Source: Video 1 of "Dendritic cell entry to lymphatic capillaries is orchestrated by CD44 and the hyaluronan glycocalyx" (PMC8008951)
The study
The authors ask how dendritic cells, immune cells that travel from tissue to lymph nodes, interact with the endothelial cells lining lymphatic vessels. They study the sugar polymer hyaluronan on the dendritic cell surface, its receptor CD44, and the endothelial hyaluronan receptor LYVE-1.

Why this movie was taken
It is the control condition for a set of movies in which dendritic cells are treated with different antibodies. Human monocyte-derived dendritic cells, matured with LPS and labelled with the cell dye CMFDA (green), were treated with control IgG and added to a cultured confluent monolayer of human lymphatic endothelial cells. LYVE-1 on the endothelium is labelled with a non-blocking antibody, 6A, conjugated to DyLight 650 (red). Single panel, spinning disc confocal, 20x objective, 37 °C. The printed clock (min:sec) runs from 00:00 to 59:45 over 240 frames, about 15 s apart. Scale bar 100 µm. White arrows are drawn on the frames; the caption does not say what they mark.

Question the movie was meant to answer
How do the dendritic cells behave on the endothelial monolayer over time, and what, if anything, happens to the LYVE-1 signal near them?

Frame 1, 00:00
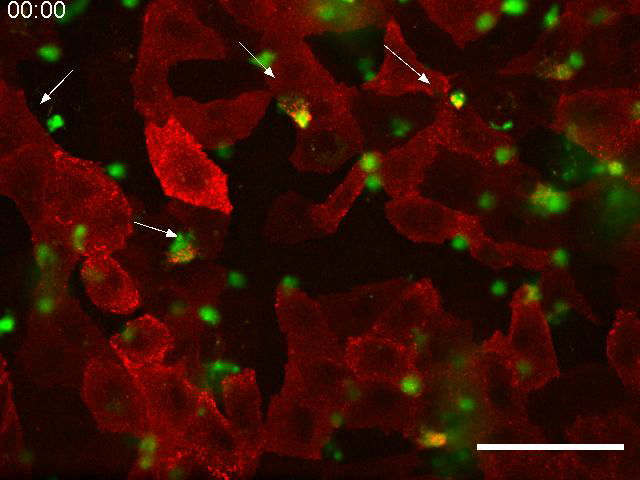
Mature dendritic cells have been placed on lymphatic endothelium, recreating in a dish the step where a migrating immune cell meets the vessel wall on its way to a lymph node. In other work, dendritic cells carry a coat of hyaluronan, held at least partly by CD44, and endothelial LYVE-1 can bind it. LYVE-1 binds hyaluronan weakly unless it is clustered, so a contact that gathers the receptor could strengthen adhesion and help the cell cross. Because 6A is non-blocking and the IgG is a control, this movie should show the unperturbed interaction.

The endothelial cells differ widely in LYVE-1: one is intensely labelled, many are moderate with puncta concentrated along their margins, and others are nearly dark. As the monolayer is confluent, the dark areas are probably LYVE-1-low cells rather than holes. Most dendritic cells are compact and rounded, about 10–15 µm across, while a few are irregular, and their varying sharpness suggests they lie at different heights.

A few dendritic cells, including some near arrows, already coincide with concentrated LYVE-1 label, even over a dim endothelial cell. That could be receptor gathered at the contact or transferred to the dendritic cell, or antibody taken up through Fc receptors; one frame cannot distinguish these.

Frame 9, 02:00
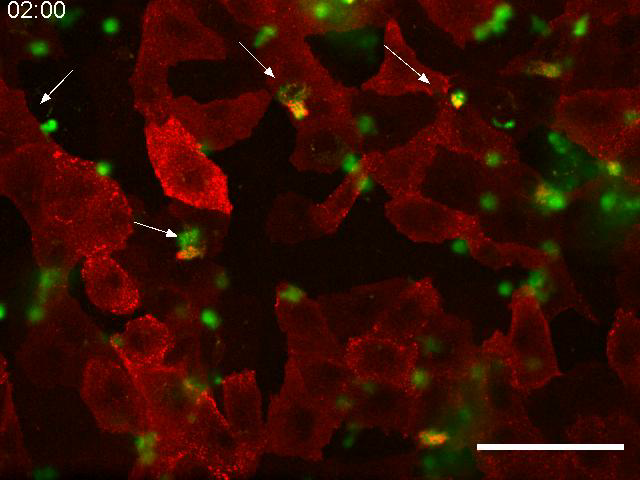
Some dendritic cells are now actively remodelling while keeping LYVE-1 label at one end. Beside the intensely labelled endothelial cell, the ragged dendritic cell extends and retracts short protrusions from one side, while its LYVE-1 label becomes a denser patch on the other. The upper, veiled cell shifts by several micrometres, with its lacy extension ahead and its labelled patch behind.

Both patches move with their cells, which argues against a fixed endothelial structure beneath. The dendritic cell probably sweeps bound material toward one pole by actin-driven flow, perhaps the start of a uropod. This fits endothelial LYVE-1 dragged along at the contact, but also label carried on or inside the dendritic cell.

Many rounded cells shift position, by crawling or loose drifting. One settles along a LYVE-1-rich cell's margin without a lasting LYVE-1 cluster, so contact alone is not enough to gather visible label within this time. The endothelial pattern elsewhere is essentially unchanged.

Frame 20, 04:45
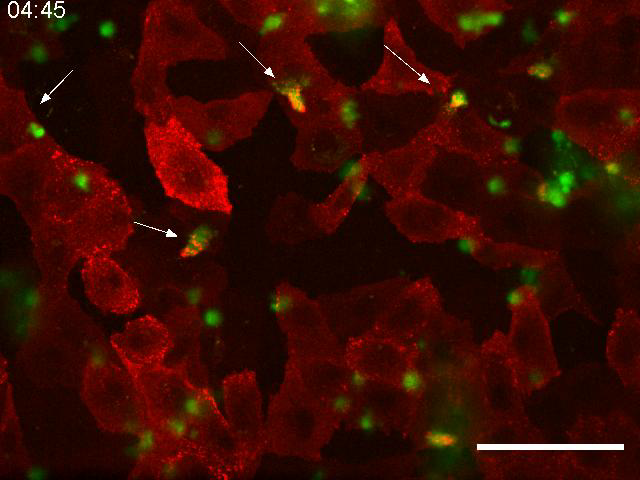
Some of the arrowed dendritic cells are polarising, and their LYVE-1 label is being reshaped with them. Beside the intensely labelled endothelial cell, the ragged cell draws in its protrusions and becomes oblong, while its LYVE-1 patch narrows to a point at one end and extends as streaks into the cell body. The upper cell crawls with its veil in front and its patch lengthening into a tail behind, the label advancing about 6 µm, or roughly 2 µm/min. The rounder cell near the junction gains a small fringe of puncta on one side by 04:45, perhaps membrane tethered to the endothelium.

Actomyosin contraction probably shapes these tails. A labelled rear following a spread front supports the uropod idea, and it means LYVE-1 label does not prevent slow crawling. The streaks could be LYVE-1 gathered around membrane folds or label carried by the dendritic cell.

By contrast, a rounded dendritic cell travels nearly 20 µm across a LYVE-1-rich endothelial cell, about 6–7 µm/min, without leaving a visible labelled trail. It may be crawling with only weak, transient receptor engagement, or sitting just above the surface. LYVE-1 abundance beneath a cell therefore does not by itself produce clustering.

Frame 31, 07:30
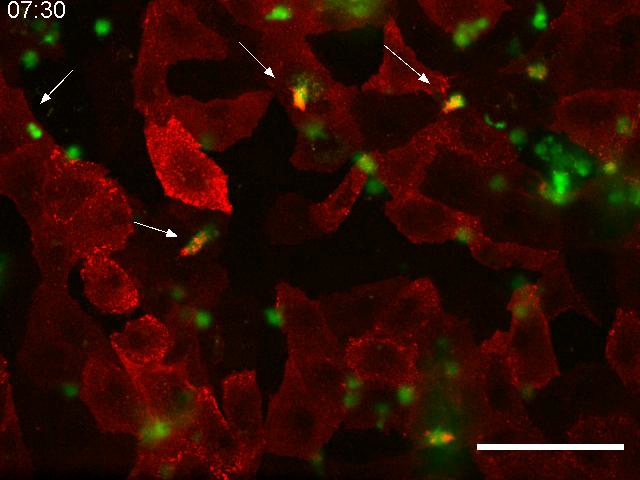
Dendritic cells carrying LYVE-1 label now look held at their labelled ends while the rest of the cell keeps remodelling. The upper cell's veil swings round and spreads again while its pointed rear shifts less than 2 µm and its tail shortens into a dense patch, as if the cell pauses and pivots on it. Beside the intensely labelled endothelial cell, the ragged cell narrows further without advancing. Its LYVE-1 stays near its highest level while the CMFDA in this plane falls by about a third, so the labelled contact outlasts the spread body above it.

At the junction, the loose fringe of puncta consolidates within minutes into a compact patch at one pole, with most of the cell body opposite. Total label there rises by roughly 40% with little change in CMFDA, so LYVE-1 is probably being recruited as well as re-sorted by membrane flow or contraction.

Meanwhile, a rounded cell moves about 20 µm over LYVE-1-rich endothelium, slows at its margin and gains no patch. This contrast fits clustered LYVE-1 strengthening attachment, but the unlabelled arrowed cell also stays in place, so visible clustering is not required for a cell to stay put.

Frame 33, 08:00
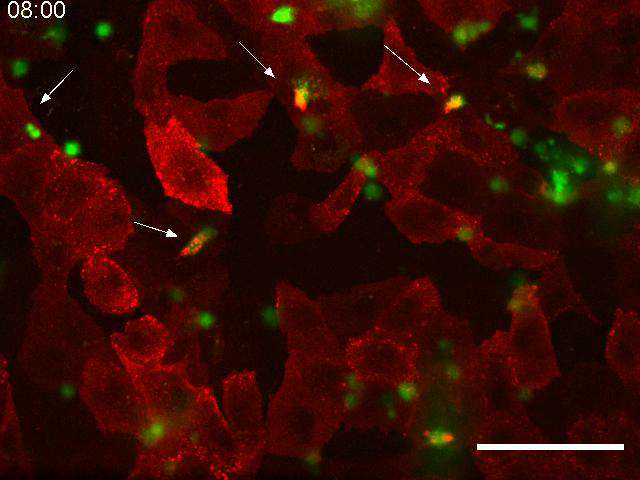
The labelled dendritic cells mostly hold their attachment over these 30 seconds, while the ragged cell continues to tighten into a spindle. Its outline becomes smoother and its LYVE-1 label stands out as elongated streaks and puncta along the body, still joined to the pointed end, which stays in place. Cortical contraction is probably folding or aligning the membrane that carries or contacts this label. The streaks could still be endothelial LYVE-1 wrapped around those folds or label on the dendritic cell, and a change in height could sharpen them.

The upper and junction cells keep their dense patches, with shifts of no more than a micrometre or two. Meanwhile, a rounded cell at a LYVE-1-rich margin edges about 3 µm outward while the endothelial puncta stay behind, so it does not visibly drag receptor. Another unlabelled cell, near the field's edge, moves 8–9 µm, too fast to separate crawling from drift. The unlabelled, two-lobed arrowed cell still barely moves.

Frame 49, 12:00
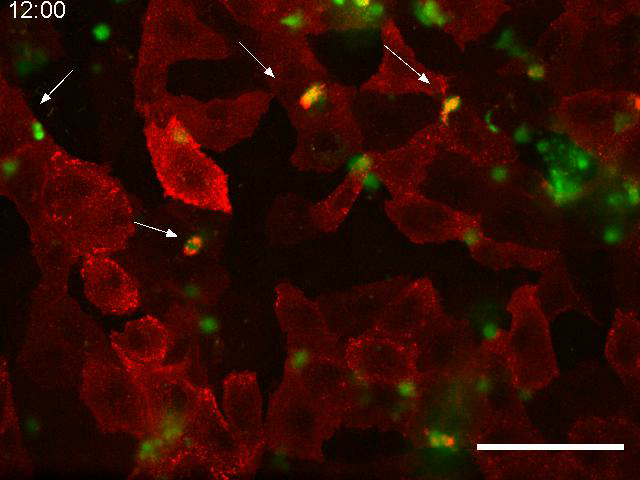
The ragged dendritic cell beside the intensely labelled endothelial cell rounds up in place, and its LYVE-1 label comes to surround it. Its spindle shortens to roughly half its length, the pointed tail withdraws, and the streaks resolve into a beaded, ring-like border around a CMFDA core. In other work, LYVE-1-rich endothelial cups enclose dendritic cells before transmigration [PMC8393520], and this may be one seen in cross-section. Label on the dendritic cell's own cortex would look similar. The CMFDA in this plane falls by a further quarter, which rounding, tilting or descent could each explain.

The upper cell withdraws its veil, and its patch shifts about 6 µm, so its hold is less fixed than a pivot. The junction cell's compact patch spreads into a fringe and lengthens into a trailing point, so tails form and collapse reversibly. An unarrowed labelled dendritic cell, under hazy cells near the lower endothelial cluster, has LYVE-1 densest at one pole and a small separate spot at the other.

A rounded cell moves about 15 µm onto the most LYVE-1-rich endothelial cell and then slows, without gathering a ring. High LYVE-1 therefore still does not guarantee visible clustering within these minutes.

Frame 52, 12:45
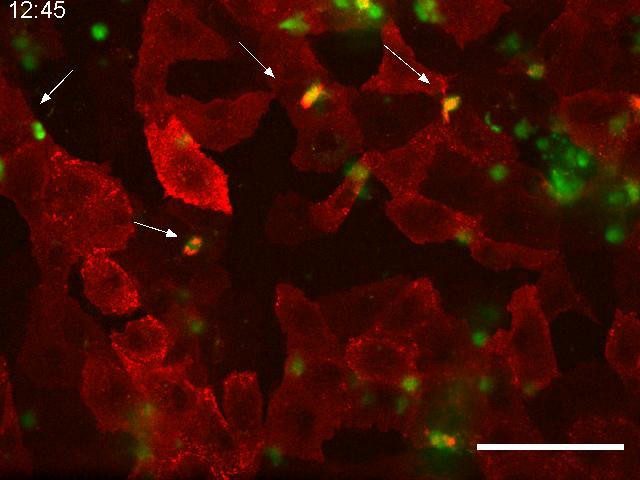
The LYVE-1-labelled dendritic cells stay put for these 45 seconds while several unlabelled ones slip past, a contrast that points to differing attachment. The ragged cell keeps its LYVE-1 border around the CMFDA-bright core, so the ring is more than a momentary fold. The border now looks uneven, densest on opposite sides of the core, so an enclosing endothelial cup remains unproven. The upper cell's patch and the junction cell's tail hold their places.

Below the ragged cell, a rounded cell moves about 9 µm, mostly in the last 15–30 seconds, and dims. Others beside LYVE-1-rich cells shift roughly 5–9 µm, several in much the same direction, while the endothelium stays still. This suggests loosely attached cells nudged by fluid, although independent crawling is possible and some rounded cells barely move or go another way. One slides along a puncta-rich margin and leaves the puncta behind. The unlabelled two-lobed cell also holds fast, so attachment without visible LYVE-1 clustering still occurs.

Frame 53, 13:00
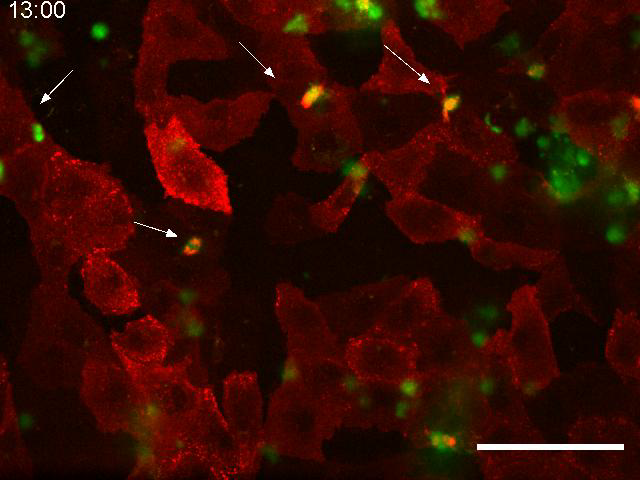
The LYVE-1-labelled dendritic cells essentially hold their state over these 15 seconds. The ragged cell keeps its uneven border around a CMFDA-bright core, while the upper cell's patch and the junction cell's tail stay in place, so these arrangements last longer than the interval. The unlabelled two-lobed cell shifts only about a micrometre.

Meanwhile, a rounded cell on moderately labelled endothelium slides about 5 µm toward that cell's edge, without pulling LYVE-1 puncta along. That is roughly 20 µm/min, faster than dendritic cells usually crawl, so it is probably rolling or drifting on weak contacts. Other rounded cells shift about 2–4 µm in differing directions and several barely move, which weakens my earlier suggestion of a shared fluid nudge; local eddies or independent movement fit better. The large dendritic cell cluster also stays put with little LYVE-1 gathered at its edge, so cells can remain in place without conspicuous receptor clustering.

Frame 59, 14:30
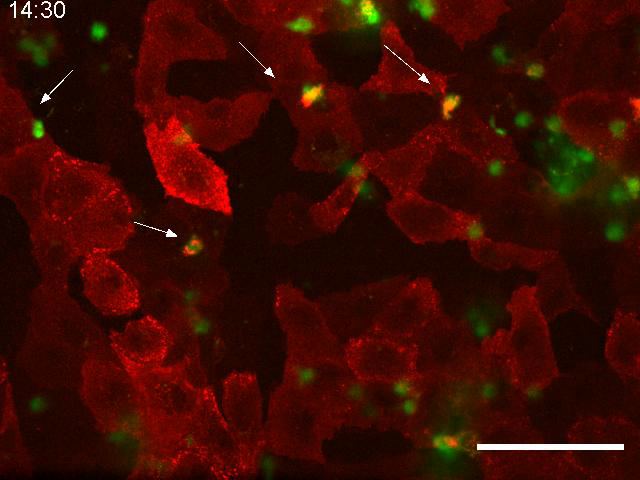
The LYVE-1-labelled dendritic cells reshape their membranes without leaving, so clustered label still goes with a held position. The junction cell shortens its pointed tail into a broader body, and label now covers most of it, while the strand of LYVE-1 reaching it from the neighbouring endothelial margin becomes less distinct. The tail probably recoiled as cortical contraction eased or a tether weakened. The upper cell likewise becomes more compact, its patch staying within a few micrometres. The ragged cell keeps its uneven border for another 90 seconds but its LYVE-1 slips by about a tenth while its CMFDA does not fall, so the arrangement may be slowly losing receptor rather than maturing into a cup.

Unlabelled cells stay mobile. One moves gradually about 11 µm inward from an endothelial edge without gathering LYVE-1. Another wanders about 10 µm inward over the most LYVE-1-rich cell, then returns to its margin, including about 8 µm in the last 15 seconds, leaving no trail. Such back-and-forth fits a cell swaying on a loose tether or in the fluid. The two-lobed cell stays put, but its lobes merge into a more compact shape.

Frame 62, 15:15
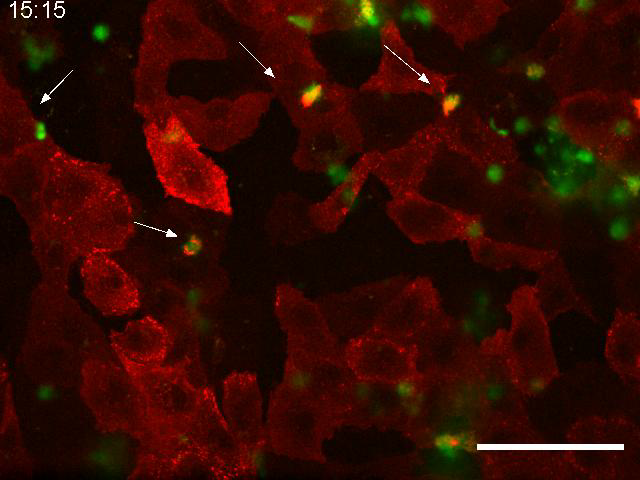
The junction dendritic cell is polarising again. After 14:30, when LYVE-1 label covered most of its body, the label becomes denser in a narrowing point at one pole while the CMFDA-rich body bulges opposite. The cell hardly moves, so contraction or membrane flow probably keeps re-sorting label within a held cell. The upper cell's patch and the ragged cell's uneven border persist, with no sign of descent.

On the most LYVE-1-rich endothelial cell, the unlabelled cell that had returned to the margin stays there for about 30 seconds, then shifts another 6–7 µm in the last 15, still gathering no label. This continues its swaying on a loose tether or in the fluid. Two neighbouring unlabelled cells by the narrow endothelial cell move about 10–12 µm the same way without displacing its puncta, so they may be drifting together. The unlabelled arrowed cell shows two lobes again, so its compaction was reversible and it is still active while held.

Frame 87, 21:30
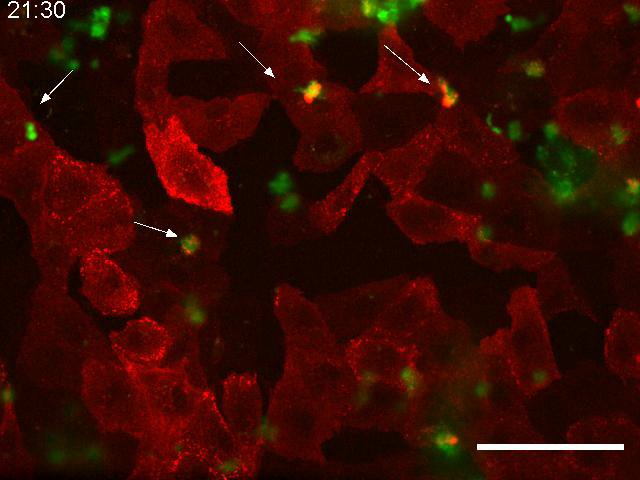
The junction dendritic cell stops simply re-sorting label within a compact body and reaches outward. From about 18:30, a narrow, LYVE-1-rich extension grows roughly 10 µm toward the neighbouring endothelial tip, leaving the cell elongated with label along much of its length while its base stays put. It may be actively probing that margin, or drawing out membrane still tethered there.

LYVE-1 clusters are also starting to come apart. The upper cell keeps its main patch, but from about 17:30 several separate LYVE-1 puncta appear on the endothelium just behind its labelled rear, denser than elsewhere on the same endothelial cell. They may be receptor released from the cluster. The ragged cell's label falls by about half while its CMFDA is unchanged and the endothelial background keeps its brightness, so gradual dispersal or uptake fits better than focus or bleaching, and a stable cup is unlikely.

The drifting pair stays together and travels about 40 µm off the narrow endothelial cell, leaving its puncta behind. The unlabelled cell on the most LYVE-1-rich endothelial cell leaves after 19:15, so abundant receptor did not retain it. The unlabelled two-lobed cell also creeps about 6 µm over moderately labelled endothelium, so its attachment is slower-moving rather than fixed.

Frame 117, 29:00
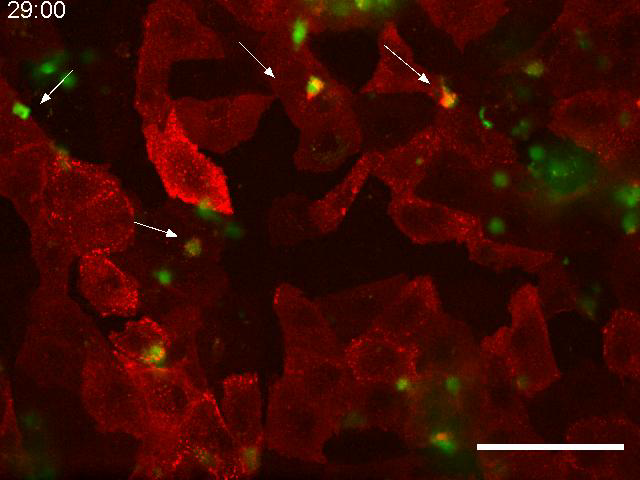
Sites rich in LYVE-1 now detain some passing dendritic cells without reliably making them gather receptor. One cell drifts onto the puncta-lined margin of a LYVE-1-rich endothelial cell around 24:00, then from about 25:30 wanders within roughly 15 µm of the same corner, still without its own clear patch. Another reaches the small rounded endothelial cell by about 25:15, slows along its rim and from about 28:00 overlaps denser label, perhaps early clustering, perhaps just the endothelial puncta beneath. By contrast, one of the drifting pair crosses the tip of the most LYVE-1-rich cell at 26:30 and is slipping off by 29:00 without a trail.

Older clusters keep shrinking while their cells stay. The upper cell's label falls by about a quarter and its rear tip narrows, with loose puncta still on the endothelium behind it. The ragged cell's beads fade by a further two fifths, and the unarrowed labelled cell loses a similar share. The endothelial background does not fade, so receptor is probably dispersing or being taken up. The junction cell's extension thins as label concentrates near its base, probably a withdrawing protrusion or tether. The two-lobed cell creeps about 15 µm, mostly before 25:15, still without visible clustering.

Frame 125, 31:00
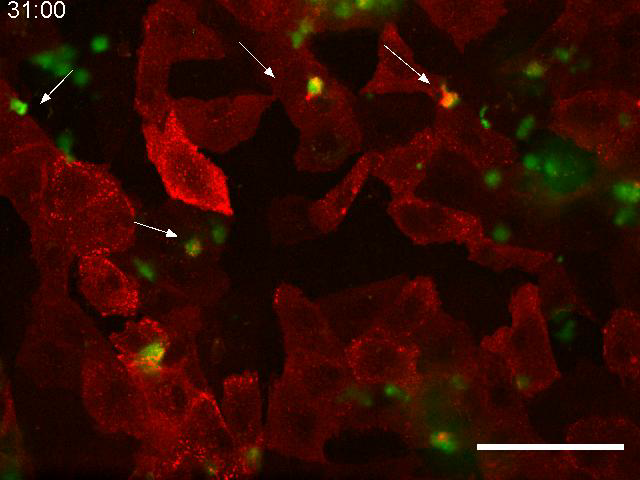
Endothelial edges rich in LYVE-1 seem to hold parts of dendritic cells while the rest keeps moving. At the puncta-lined corner, the detained cell's CMFDA-bright body moves about 10 µm off the edge, leaving a narrow end at the same puncta. The cell is probably straining against an adhesive foot or membrane tether, although a tilting or refocusing body could look similar. On the small rounded endothelial cell, the other detained cell broadens, and LYVE-1 around it rises by more than half in two minutes. That favours spreading with receptor gathering, though folded endothelial membrane could add to it.

The upper cell's patch draws into a point at one pole, and the junction cell stays at its endothelial tip. The ragged cell's remaining puncta hold at the low level reached by 29:00, with no renewed gathering.

The drifting cell slips free of the most LYVE-1-rich endothelial cell, leaving no trail, while the unlabelled cell below the ragged one elongates and moves about 13 µm. Retention therefore still varies between cells.

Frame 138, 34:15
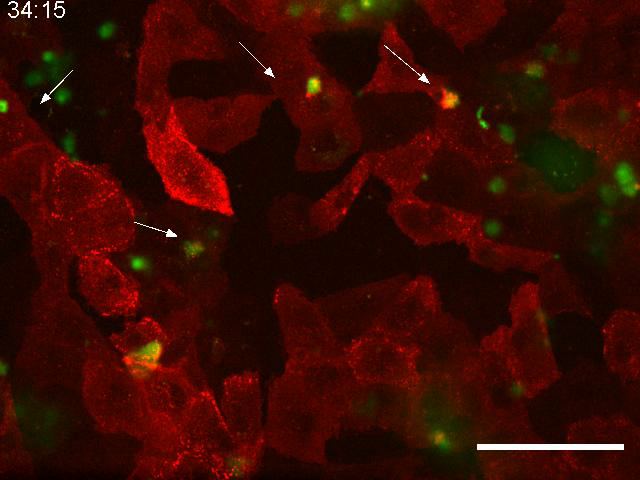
The dendritic cell detained on the small rounded endothelial cell is tightening its contact. Its CMFDA-bright body sharpens into a wedge, with LYVE-1 streaks and puncta along its narrowing side, while its position barely changes. Label around it rises by a further half or more with little change in CMFDA, which strengthens the case for receptor gathering after contact, though folded endothelial membrane beneath could look similar.

At the puncta-lined corner, the other detained cell's body blurs and swings before coming back into view near the same margin, its narrow end still there. A flexible tether fits better than steady straining outward.

The unlabelled two-lobed cell glides about 10 µm in the same direction, roughly 3 µm/min, until it reaches the field's edge, without a visible LYVE-1 trail. That steadiness suggests crawling, so conspicuous clustering is not needed for migration.

The upper cell's pointed patch shortens and loses label, while the junction cell keeps its dense label. The ragged cell's puncta fade further although its CMFDA changes little, so the label is being lost faster than the cell is.

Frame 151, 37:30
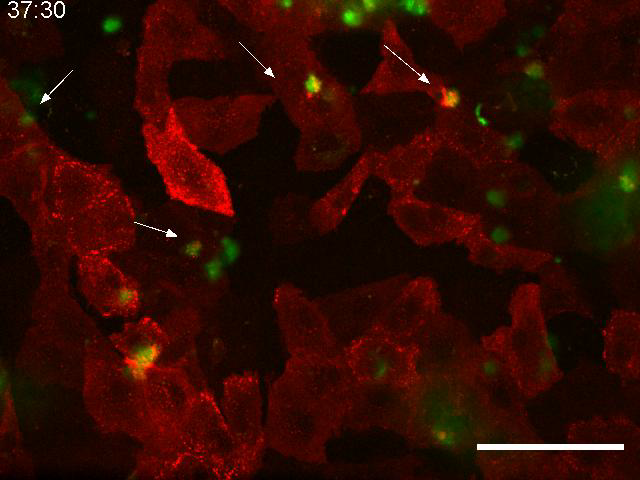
The dendritic cell on the small rounded endothelial cell appears to be concentrating LYVE-1 at its contact. Its CMFDA-bright wedge shrinks slightly while the streaky label condenses into a dense patch at one side, close to where the cell has been held, and total label there is now more than three times its 29:00 level. This strongly favours gathering by contraction or membrane flow, although folded endothelium remains possible. The upper cell also stays, but its rear label is reduced to a small spot just behind the body, with scattered puncta on the endothelium beyond it.

Other holds are weaker. The dendritic cell at the puncta-lined corner slides its body roughly 25 µm along the margin and fades from focus, leaving the puncta behind, so its tether was probably stretching or giving way. The unlabelled two-lobed cell leaves the field by about 36:30, ending its steady glide without a trail. The cell below the ragged one blurs, then reappears over LYVE-1-rich endothelium about 24 µm away; its overlap could be passive.

The ragged cell has only faint puncta left on a smaller CMFDA body, with no sign of a cup re-forming. Dendritic cells newly appearing beside it probably settled from above.

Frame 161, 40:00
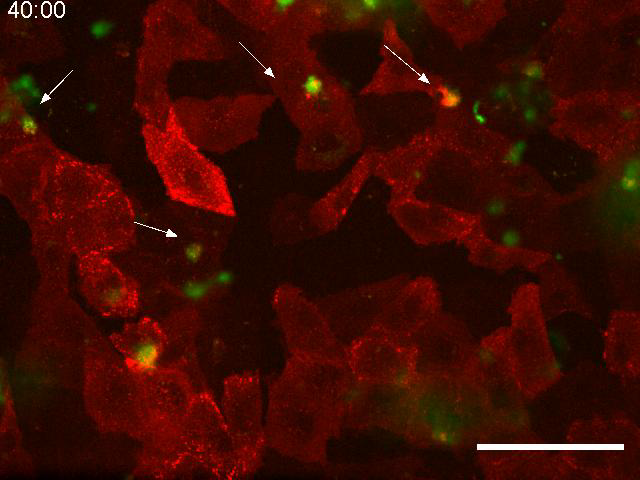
A dendritic cell on the endothelial margin near the leftmost arrow acquires LYVE-1 label while barely moving. Its hazy CMFDA body sharpens, and puncta appear along it between about 39:15 and 40:00. The endothelium stays in focus throughout, so a patch already at its surface should have shown earlier. The cell probably settled and gathered receptor within about a minute, although it could have brought label down with it.

The junction cell pushes or draws out a LYVE-1-rich hook toward the endothelial tip from about 38:45, renewing its earlier extension. On the small rounded endothelial cell, the held cell becomes rounder, and its label draws into a bright wedge on one side. Total label eases only about 15% from its peak, so the cluster is consolidating rather than dissolving. The upper and ragged cells keep their places but little of their former label.

The two newcomers beside the ragged cell move about 19 µm away, still linked by a stretching bridge and with no LYVE-1 patch. The cell overlapping LYVE-1-rich endothelium slides and fades without gathering label, which favours passive overlap. The corner cell disappears from focus too, leaving the margin's puncta.

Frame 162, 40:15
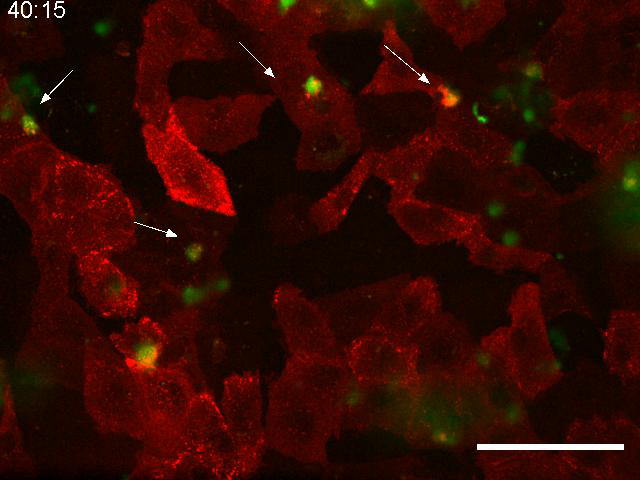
The LYVE-1-labelled dendritic cells hold their positions over these 15 seconds, and one is still gathering label. The cell near the leftmost arrow keeps its puncta in the same place while its LYVE-1 signal rises by about a third, although the endothelium as a whole does not brighten, so its contact is growing rather than merely overlapping. Its hazy, unlabelled neighbour dims, probably by rising or drifting out of focus. The junction cell's LYVE-1-rich hook, the upper cell's small patch, the ragged cell's faint puncta and the dense wedge on the small rounded endothelial cell also persist.

The two linked newcomers below the ragged cell move together by about 4–5 µm, with little change in their spacing and no LYVE-1 gathered. Fluid motion acting on a loosely attached pair is the likeliest cause. An elongated unlabelled cell at a dim endothelial edge swings slightly, while two rounded cells beside the LYVE-1-rich strip barely move, so staying put this briefly still says little about receptor engagement.

